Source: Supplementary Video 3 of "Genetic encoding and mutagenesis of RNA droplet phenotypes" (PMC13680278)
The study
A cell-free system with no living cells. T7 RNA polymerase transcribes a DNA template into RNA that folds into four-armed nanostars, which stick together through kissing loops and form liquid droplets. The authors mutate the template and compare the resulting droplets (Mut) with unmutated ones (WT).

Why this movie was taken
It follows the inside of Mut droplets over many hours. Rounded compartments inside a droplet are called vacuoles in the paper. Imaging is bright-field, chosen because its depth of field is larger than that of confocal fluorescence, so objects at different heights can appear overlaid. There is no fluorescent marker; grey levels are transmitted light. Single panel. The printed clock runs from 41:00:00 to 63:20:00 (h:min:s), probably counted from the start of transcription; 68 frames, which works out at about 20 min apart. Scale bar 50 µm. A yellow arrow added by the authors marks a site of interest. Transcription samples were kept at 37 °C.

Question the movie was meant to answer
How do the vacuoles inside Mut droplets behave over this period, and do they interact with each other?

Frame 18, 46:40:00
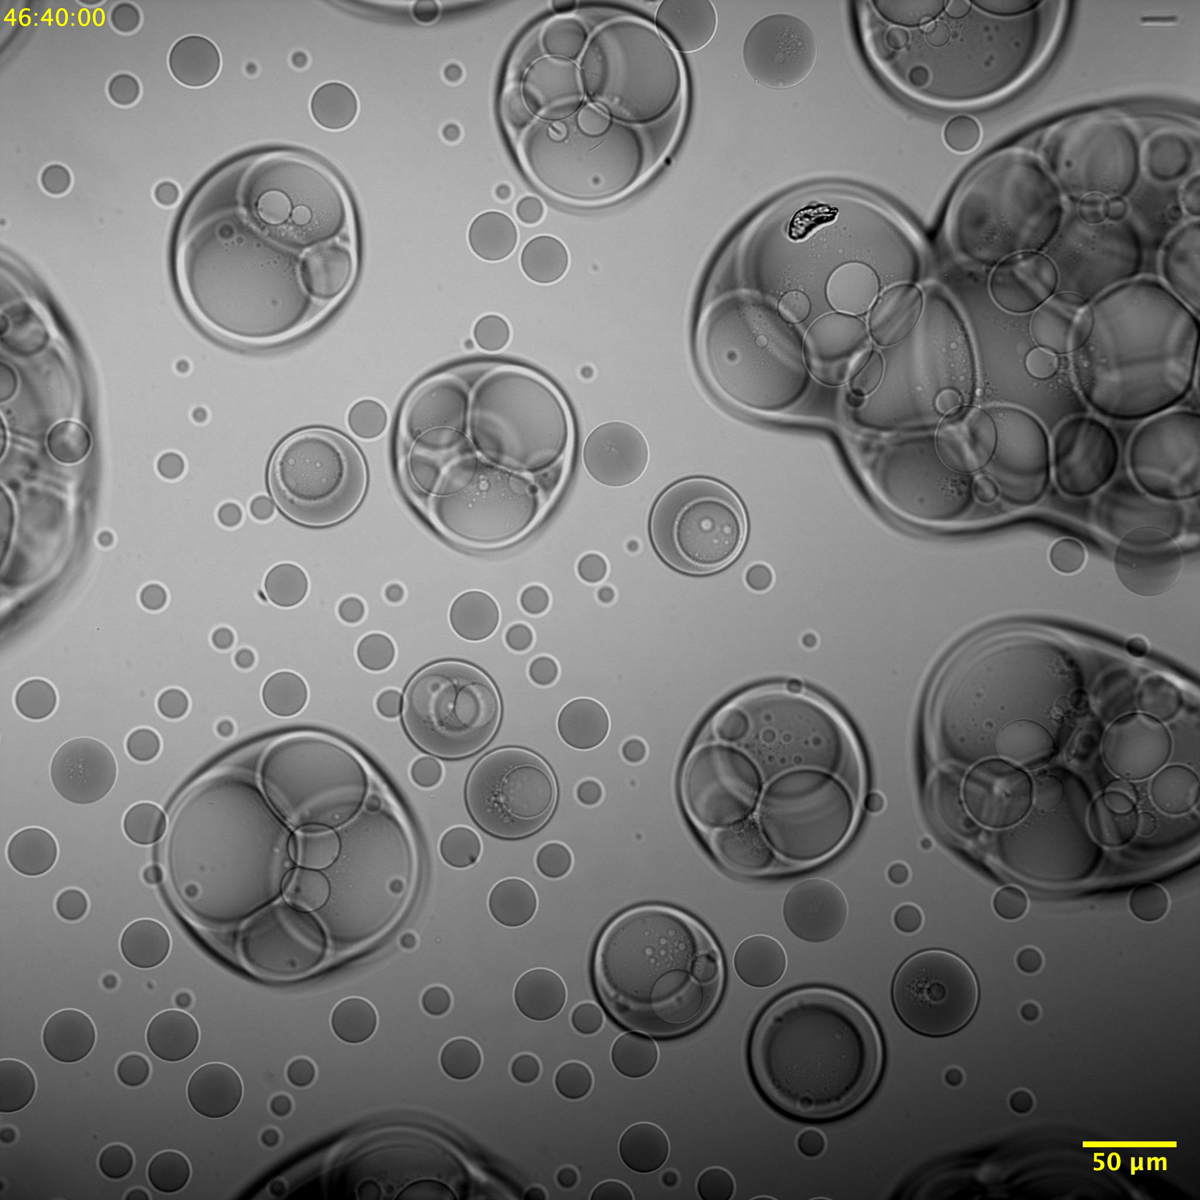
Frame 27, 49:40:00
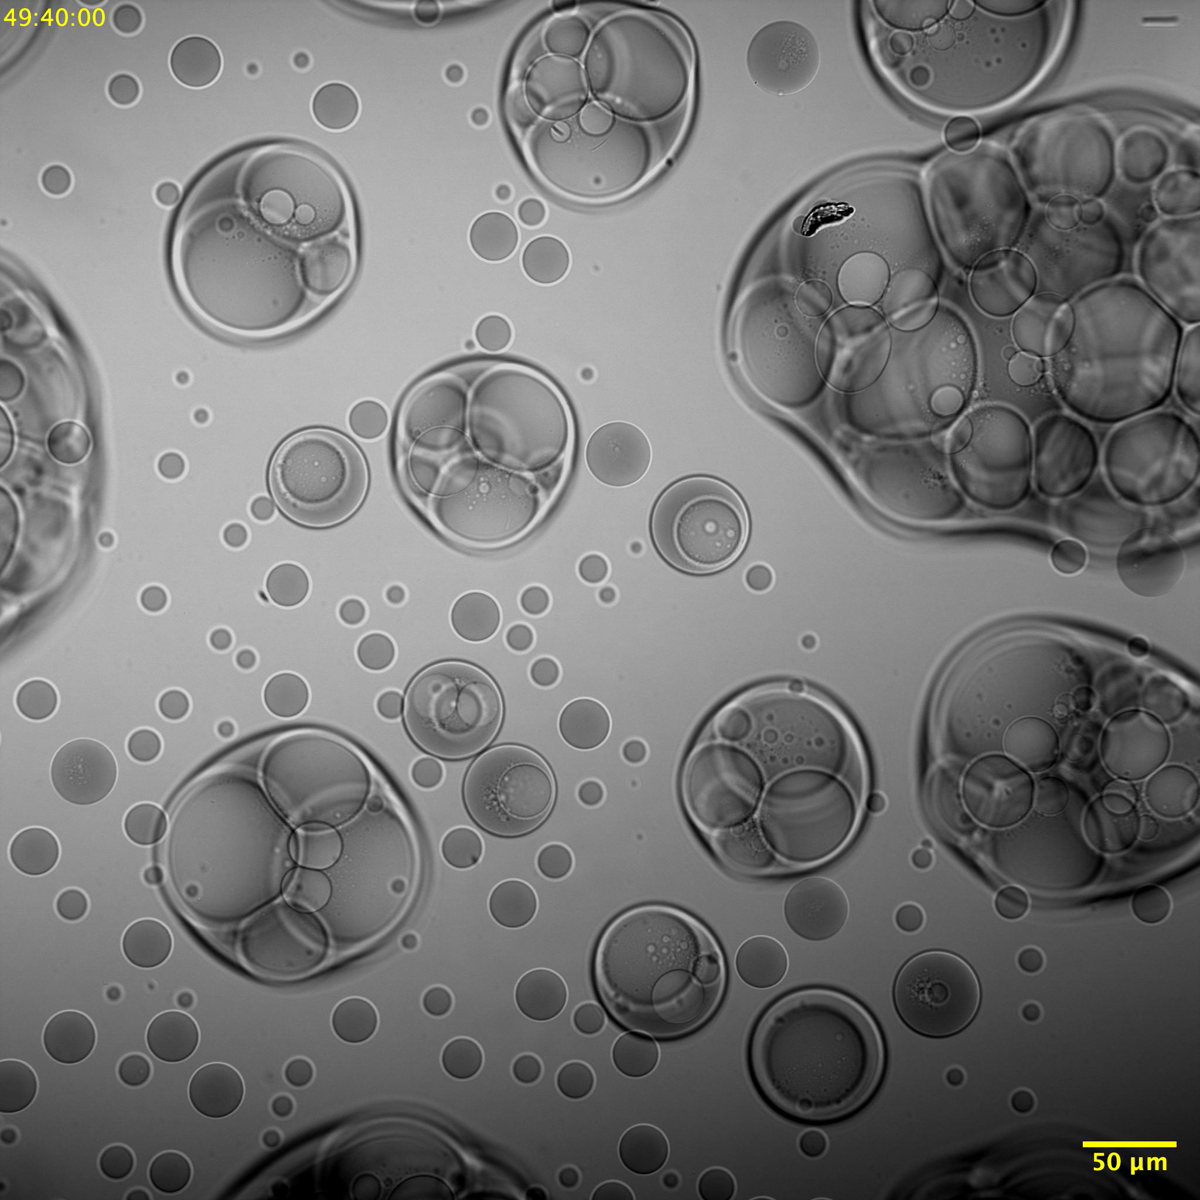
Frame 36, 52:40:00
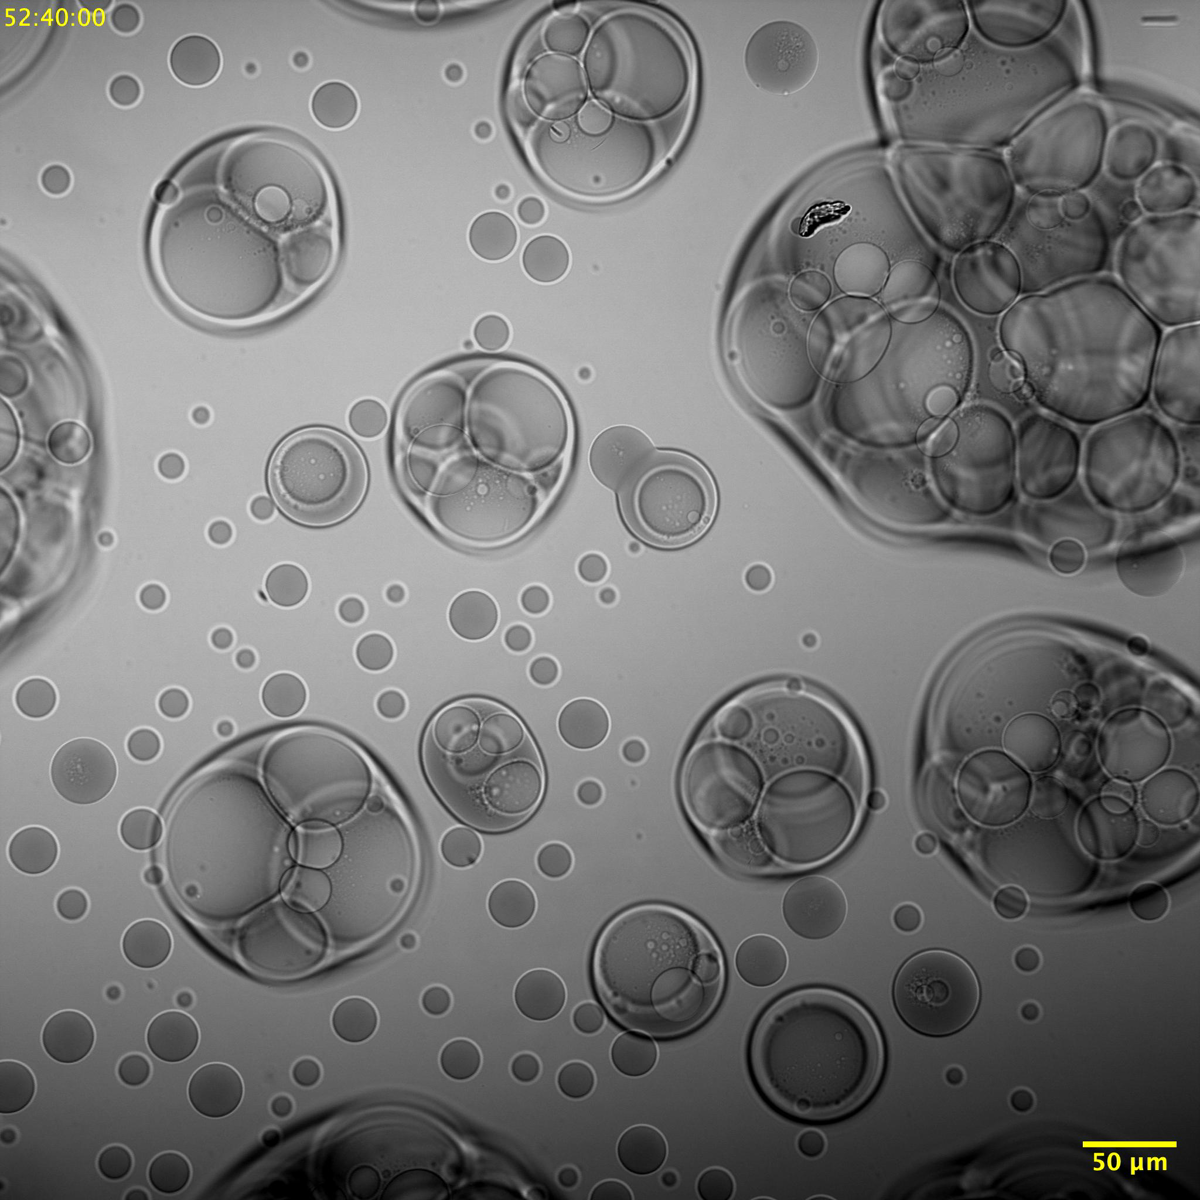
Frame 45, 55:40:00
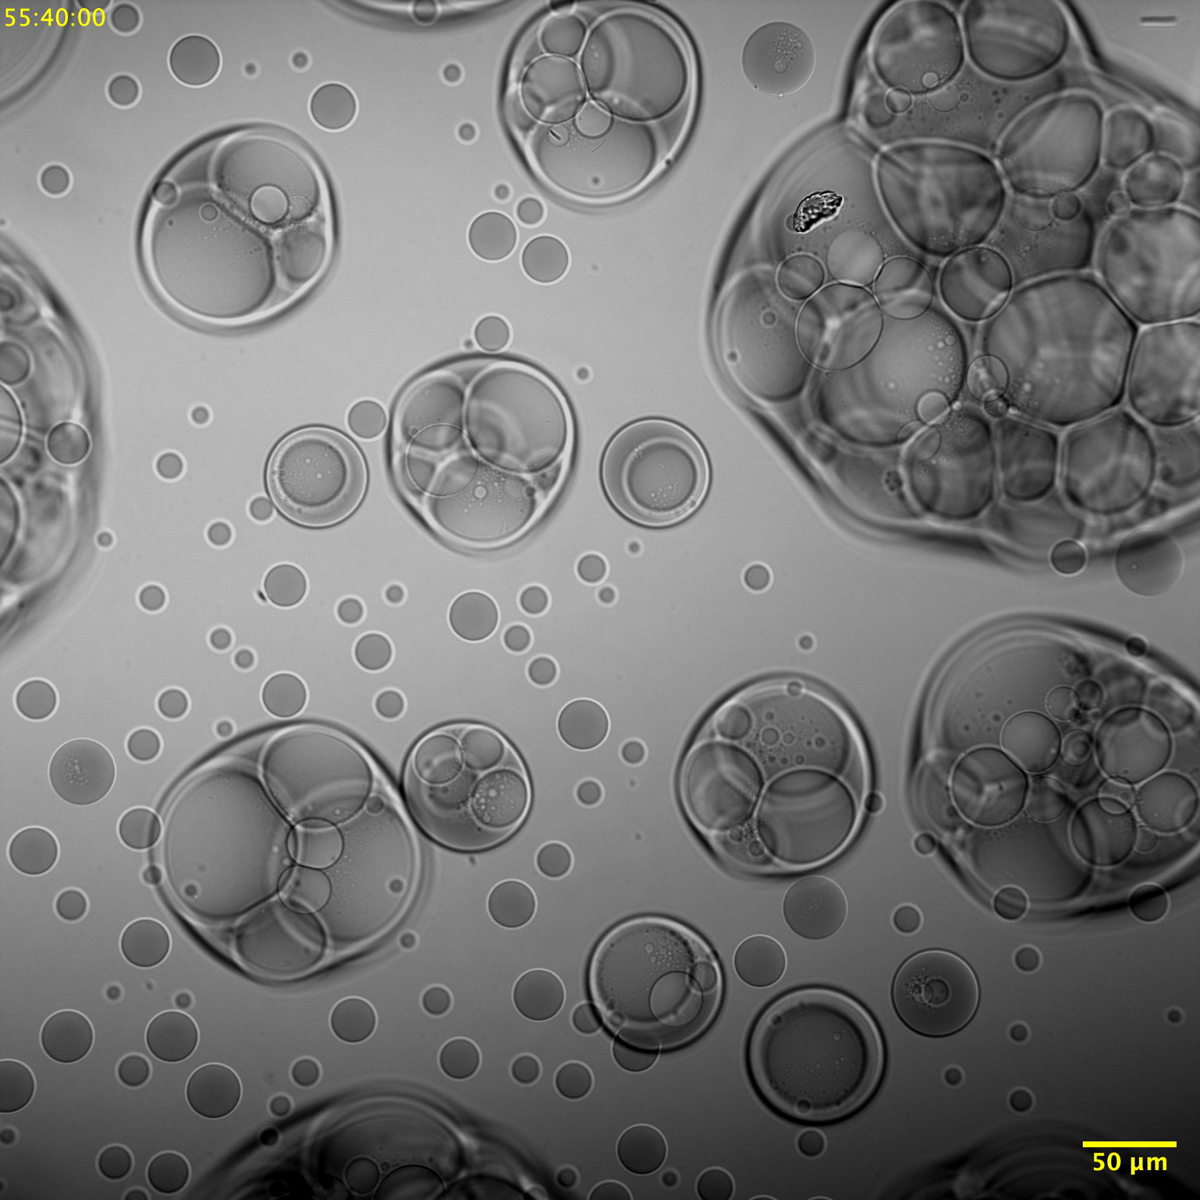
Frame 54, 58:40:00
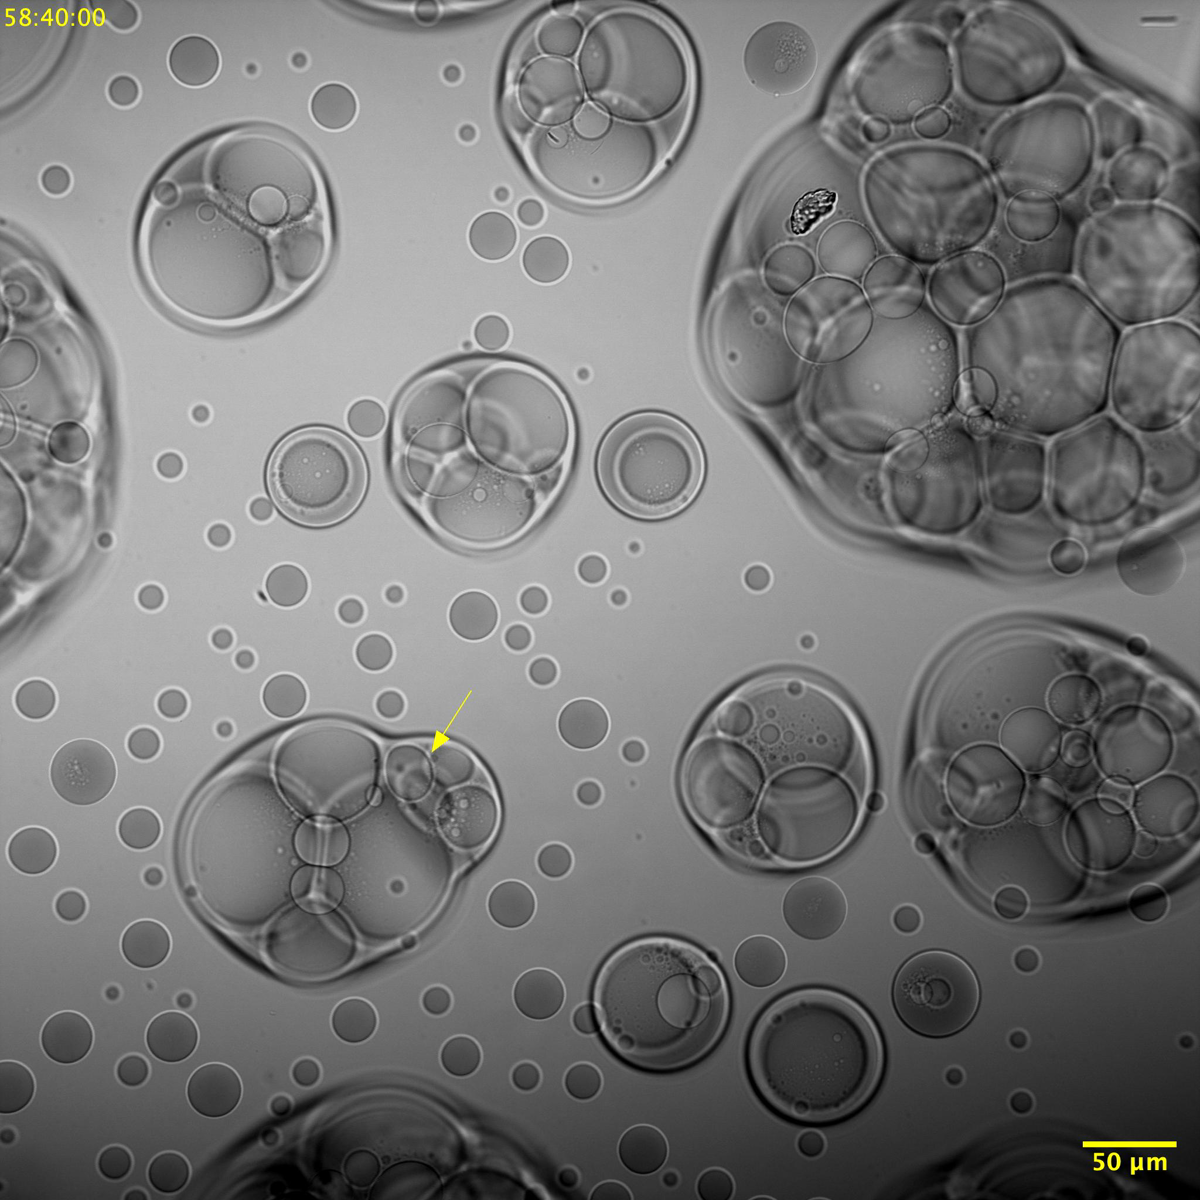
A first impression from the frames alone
A stationary droplet reorganises inside and starts to move before it makes contact. Seen: this droplet holds an off-centre vacuole with several small inner bodies and stays nearly in place until about 50:20. Between 51:00 and 51:40 the conspicuous inner bodies shift or are lost, the vacuole becomes more centred in projection, and the droplet moves toward the neighbour it joins at 52:40. The internal change begins before the neck opens, so fusion cannot be its cause. Inference: the droplet may have rolled after detaching from the floor. Alternatively, inner bodies were absorbed by the shell and the change in interface or weight freed it. The order of events suggests that internal remodelling can trigger an encounter between droplets.

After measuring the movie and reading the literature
Hollow RNA droplet may roll into its neighbour
A hollow RNA droplet that seems to rearrange inside before drifting into its neighbour starts both changes together and visibly loses nothing, as expected if it is rolling like a ball, although a stuck base with a sliding top is not fully excluded.

The first reader saw a still droplet change inside, then set off towards a neighbour, and proposed that remodelling set it free. The movement is real; the order is not supported. The droplet creeps about 3 px over 28 frames, then steps 3-8 px per frame from frame 30, with small background drift. Its inner bodies start their fast shift in the same 20-minute interval. They are not lost: 5 of 5 tracked bodies persist to frame 36 and others slide into view in the lower-right shell. Vacuole radius and shell volume show no jump. A slow interior drift does precede departure, which keeps a weaker form of the reader's idea alive.

Two things were not settled. No height was measured, and in projection rolling (0.41 px error) and a base that stays behind while the top slides (0.43 px) fit almost equally before contact. I favour rolling because the outline stays round, the largest body changes focus as it nears the rim, and bodies cross from vacuole face to rim. A rotation with one axis fits all five bodies with 0.43 px error, and its direction agrees with travel to about a degree. Strict no-slip rolling is not shown: several numbers point to more rotation than distance travelled.

Support elsewhere is partial. In Video 4 one droplet makes a 48 px burst while a small inner vacuole lags along the same line at about 0.78 of the travel, slightly above the no-slip ceiling of 0.71. In the main movie a second droplet advances 11 px and its inner cluster about 6 px before absorbing a neighbour, with a poor match at the end. Video 6 was not decisive and Video 2 was not analysed.

The cause is untested. The droplet travels straight away from its off-centre vacuole, towards its thick side, and vacuoles in the related DNA system are lighter than their surroundings, so weight is plausible. But all three moving droplets also meet another droplet, so a pull is not excluded.

The source paper reports bursts and explains them by vacuoles displacing mass, using an angle that peaks near 180 degrees, with a small population near zero. Here that angle is 1-25 degrees in 7 of 7 steps. One episode does not overturn that histogram; it names a rival that the paper does not discuss. The nearest work, popping-driven DNA droplets, is faster and shrinks the vacuole. Limited searches found no report of rolling vacuolated condensates. A z-stack each minute with beads in the shell would decide it.

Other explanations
1. Stuck base with top shearing forward, about 15-20%. For: it gives shifts graded with height and fits almost equally well before contact (0.43 vs 0.41 px). Against: outline stays circular at constant radius; bodies change focus and cross to the rim.
2. Internal remodelling triggers motion (first reader), about 8%. For: slow interior drift precedes departure. Against: no discrete earlier change, same-interval onset, bodies persist, shell volume flat. Faster order within 20 min is untested.
3. Vacuole-driven mass displacement (the paper's mechanism) in this episode, about 10%. For: vacuole slowly grows; motion is burst-like. Against: it expects alpha > 90 deg; 7 of 7 steps here give 17, 10, 25, 8, 1, 7, 8 deg; no burst of vacuole growth.
4. Pull by the neighbour or flow as driver, about 30%; compatible with rolling. For: the heading points at the neighbour, and all three moving droplets measured meet or overlap another droplet during or soon after the move. Against: motion starts before the outlines touch, and small droplets nearby stay within about 1-2 px. After frame 34 a contact pull is likely.
5. Stage drift or focus artefact, <2%.

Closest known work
Nearest opened: PMC10275875. DNA nanostar droplets move in bursts away from an off-centre vacuole when it pops; vacuoles are stated to be less dense and to rise. Same: off-centre vacuole, motion away from it. Differs: jetting with visible vacuole shrinkage at 29-176 nm/s; here the vacuole is kept and speed is about 1.5-4 nm/s. PMC13680278 (source, opened): bursts, more encounters and a vacuole-linked mechanism, but no rolling; its alpha test assumes opposite motion, whereas this droplet gives 1-25 deg. PMC12407311 (abstract only): emulsion droplets roll, driven by a magnetic cluster. PMC8302624 (abstract only): water droplets rolling between inclined plates. What is left as new: evidence in one droplet, with partial support in two more, that interior shift and travel of a vacuolated RNA condensate are one rolling-like motion.

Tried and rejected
Stage drift: rejected. Loss or absorption of bodies: rejected at this resolution. Discrete interior change before motion: rejected at 20-min resolution. Proof of no-slip rolling: failed; shear limit fits nearly as well and several numbers suggest over-rotation. Circle fit of the vacuole jumped to another edge after frame 32; redone. Stationary-control crop missed its droplet; not used. Second main-movie droplet: template match falls to 0.81 and 0.62 during the move, so weak. Video 4 circle fit degrades at frames 13-14 (error 1.0-1.2 px). A pair that fuses at frames 30-31 starts in the same interval about 360 px away; no link shown. Top-left droplet not measured.

